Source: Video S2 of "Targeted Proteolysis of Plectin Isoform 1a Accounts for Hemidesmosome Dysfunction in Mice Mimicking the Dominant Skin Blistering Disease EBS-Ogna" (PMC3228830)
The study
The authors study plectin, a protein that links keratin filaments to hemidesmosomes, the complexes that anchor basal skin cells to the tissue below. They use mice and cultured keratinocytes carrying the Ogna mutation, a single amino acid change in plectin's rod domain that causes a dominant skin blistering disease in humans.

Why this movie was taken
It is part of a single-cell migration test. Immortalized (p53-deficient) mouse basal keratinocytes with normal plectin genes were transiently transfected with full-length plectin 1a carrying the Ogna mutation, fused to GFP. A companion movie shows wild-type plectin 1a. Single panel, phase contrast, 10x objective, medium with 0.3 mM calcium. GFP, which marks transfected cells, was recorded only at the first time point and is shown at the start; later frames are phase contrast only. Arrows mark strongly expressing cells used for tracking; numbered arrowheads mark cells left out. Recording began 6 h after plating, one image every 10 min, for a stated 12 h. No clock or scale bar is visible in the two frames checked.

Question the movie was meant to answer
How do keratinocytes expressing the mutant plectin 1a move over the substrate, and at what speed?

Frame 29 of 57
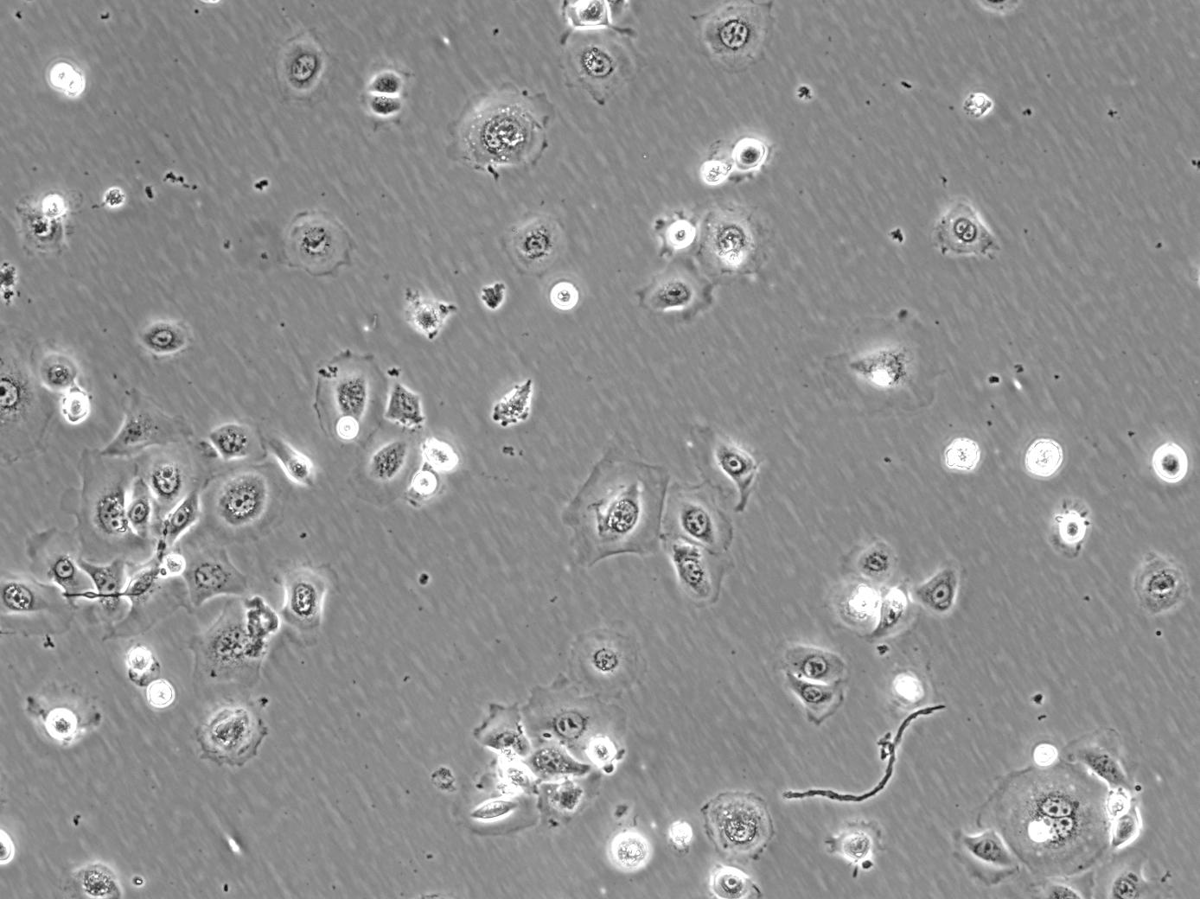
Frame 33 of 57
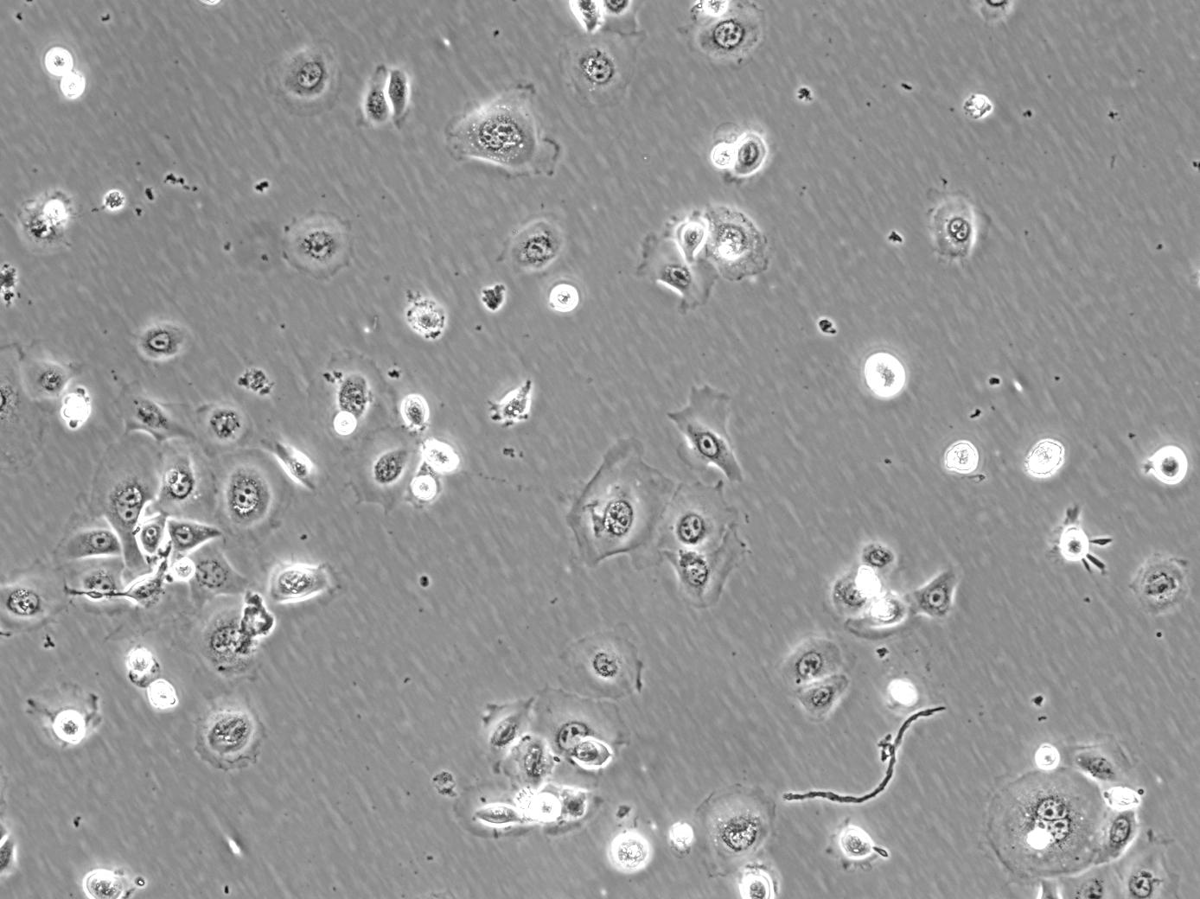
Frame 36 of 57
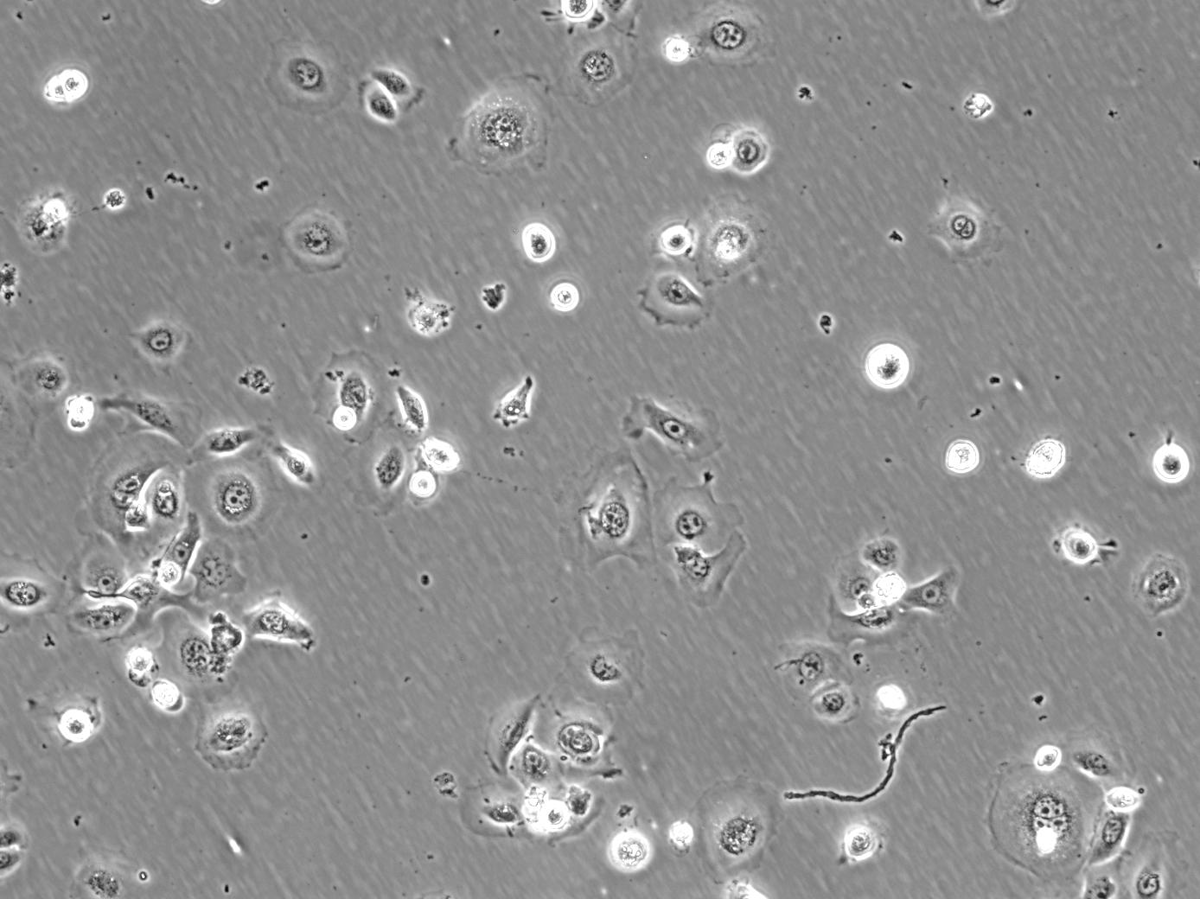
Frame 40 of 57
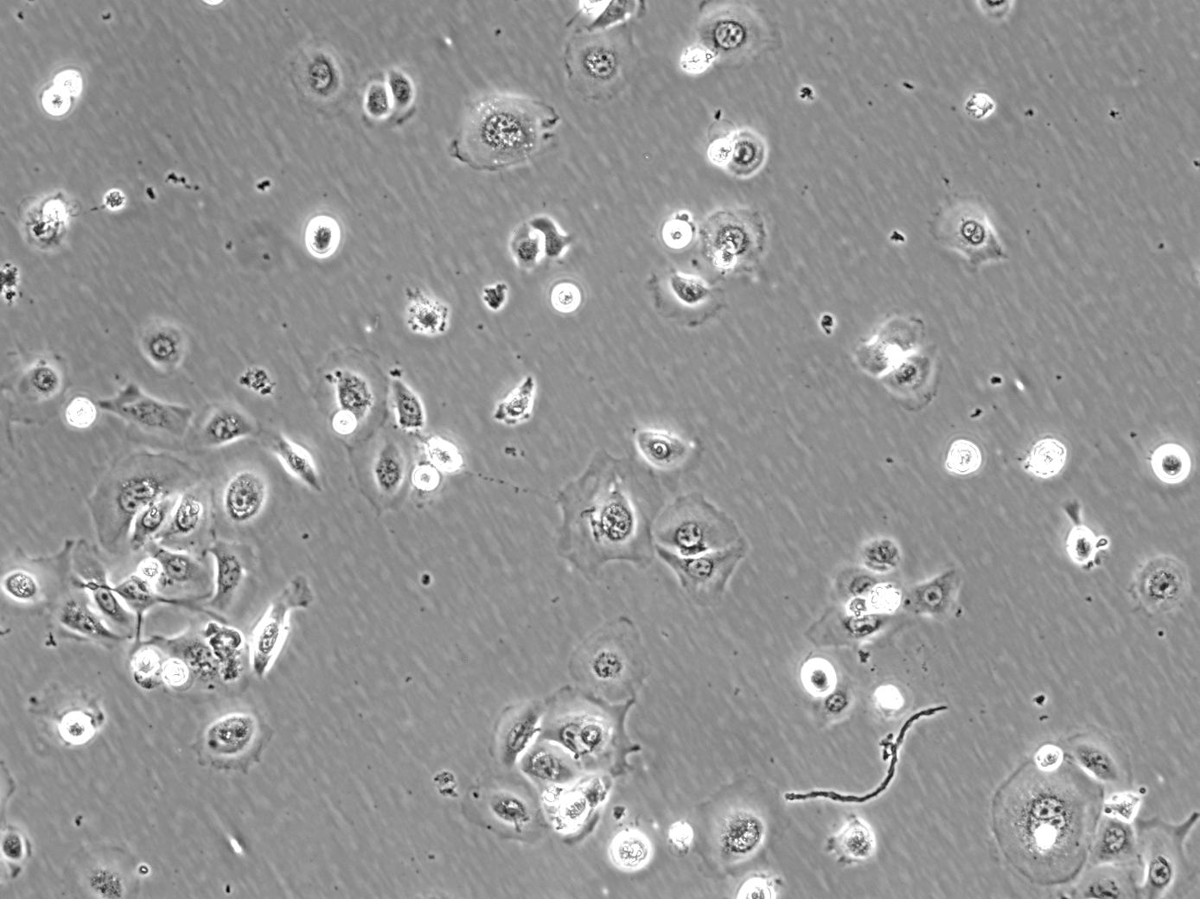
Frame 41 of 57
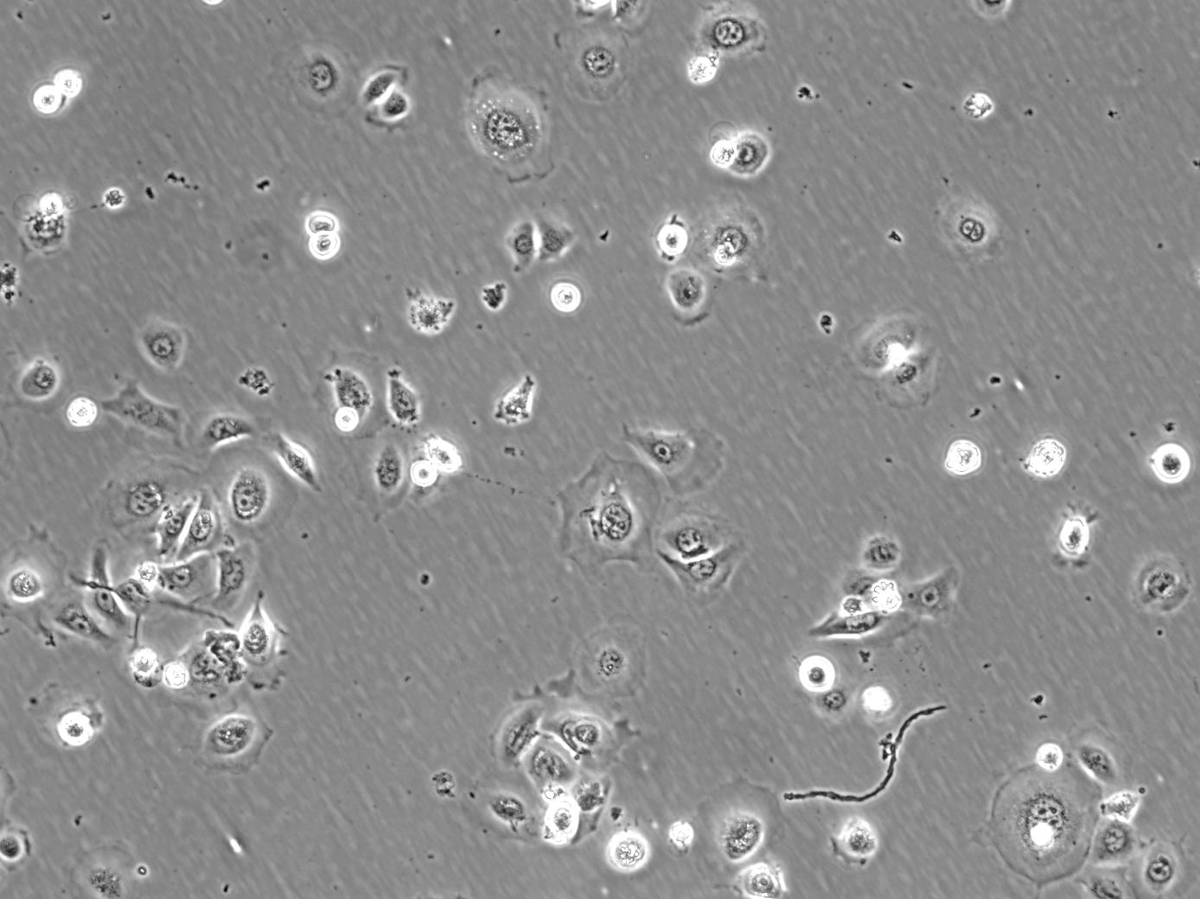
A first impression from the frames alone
Sister keratinocytes spin about each other in one sense for hours, then separate. Frames: after cleavage the two sisters stay docked along a straight border, and the line joining them keeps turning (stacked, side by side, stacked again). Earlier tracking gave a little over two turns, all in one sense, with almost no travel as a pair. The sisters part only at the end. Single cells in the same field lose their front within 10 to 20 minutes, so a rotation sense held for about 4.5 h is far more persistent than single-cell polarity here. Inference: each sister pushes along the shared edge, and the contact stabilises polarity that lone cells cannot keep. Rotation of small epithelial groups is known, but its link to fresh division and to plectin is not addressed by the background.

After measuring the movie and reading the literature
One sister-cell pair waltzes clockwise after division
In one of six newborn pairs of mouse skin cells followed, the two sisters appear to circle each other about two and a quarter times in one direction before loosening; the other five turned less than half a circle, and paired skin cells are already reported to rotate.

What could not be tested comes first: there is no faster filming to fix which sister is which, and no perturbation of contacts or plectin. Direction at the fastest steps, and all mechanism, are inference.

The first reader's description holds for one pair. A cell near the upper left divides at frame 27; its daughters flatten against each other and their shared border turns clockwise on screen for 25 of 25 frame steps. Nuclei give 795 degrees, the border 810, while the pair's midpoint moves under 4 pixels net in a steady field. The pace is fast in frames 34-42, slow to 48, then fast until the sisters loosen at 52-53, with a third cell alongside.

Three measurements do not help or go against this. A texture correlation that can tell the sisters apart agrees in 22 of 25 steps but narrowly prefers the reverse at frames 36, 40 and 41; taken literally it sums to only about 174 degrees, against about 714 if those steps are read like their neighbours. A ruffle-position index averages zero and misfires on a still pair. The border's bend is tiny, and in frames 33-35 it has the form linked elsewhere to the opposite sense. Clockwise for two turns remains the most sensible reading, not proof. The clock is uncertain too: 45 phase frames at 10 min is 7.3 h, so the turning lasted 4.2 h, or 6.8 h if the film spans 12 h.

Full turning is 1 of 6 sister pairs followed. In this film another turns about 147 degrees the opposite way, two do not turn, and one beside a neighbour shifts less than a quarter turn; in the wild-type film one makes about a quarter turn in a crowd. A collision pair there does not turn once settled. So fresh division plus a shared edge is not enough. Of five lone cells, four were weakly persistent and one migrated steadily, so contact-given polarity is only partly supported.

Plectin can be set aside for this pair: its mother's position shows no GFP while a marked expresser is plain.

The source paper, including Figure 5 and both videos, reports only single-cell speeds and excludes mitotic cells. Pair rotation is known: the nearest paper opened reviews it in vitro (PMC10259515), unconfined colonies rotate with random sense, and a 2015 paper, seen only as a citation, is titled 'Rotation is the primary motion of paired human epidermal keratinocytes'. This is a clean but ordinary example.

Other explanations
1. Identity swap or aliasing at 10 min: not excluded, about 12%. For: 3 of 25 texture steps narrowly prefer it and the literal texture sum is about 174 deg. Against: 22 of 25 texture steps and the neighbouring border steps are clockwise.
2. Drift, camera rotation or flow: excluded; neighbouring pairs and debris do not turn, jitter about 2 px.
3. Fixed handedness (cell chirality): not supported; A3 turns opposite to A0. Two turning pairs cannot exclude a bias. About 3%.
4. Ogna plectin loosening anchorage: no detectable GFP in the mother. About 2%.
5. Residual post-mitotic torque or re-spreading: motion is fastest 1-2.5 h (at 10 min/frame) after cleavage, at 34-42. About 3%.

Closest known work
Nearest opened: PMC10259515 (by passages). Zebrafish sibling hair cells rotate up to 180 deg; it reviews in vitro pair rotation (Brangwynne 2000, Huang 2005, Leong 2013, Camley 2014) as motility plus adhesion plus confinement, with a sigmoid border matching the sense. Same: sibling/adherent pairs rotating about a fixed centre. Differs: here unconfined mouse keratinocytes, more than two apparent turns. 
Nearest by subject, NOT read: Tate et al. 2015, J Dermatol Sci, 'Rotation is the primary motion of paired human epidermal keratinocytes'; seen only as reference 35 of PMC6904747 (opened by passages); search did not return it. Judged from its title: same behaviour and cell type, human not mouse. 
PMC9943890 (by passages): unconfined T84 colonies rotate with random sense; colonies rather than pairs. PMC4205601 not open. PMC10392064 and PMC3628097 searched for rotation, nothing on pairs. 
Left as new: at most a mouse p53-null example timed from its division.

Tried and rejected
Mis-placed crops (B2; A6; B4) discarded. The nuclear-minimum axis jumps for A2 and fails for A3 after frame 54 (its reading there goes to +72), so border and texture were used. Ruffle 'clockwise-ahead' index, meant to fix the direction, gave no support: mean -0.05 and 15 of 30 frames positive in A0; positive in 7 of 7 frames 36-42, but chosen afterwards, and 9 of 9 positive at 49-57 in non-rotating A4. The sigmoid test gave no support either: mean -0.07 in A0, -0.1 in A3, and early S-bends run against the expected rule.

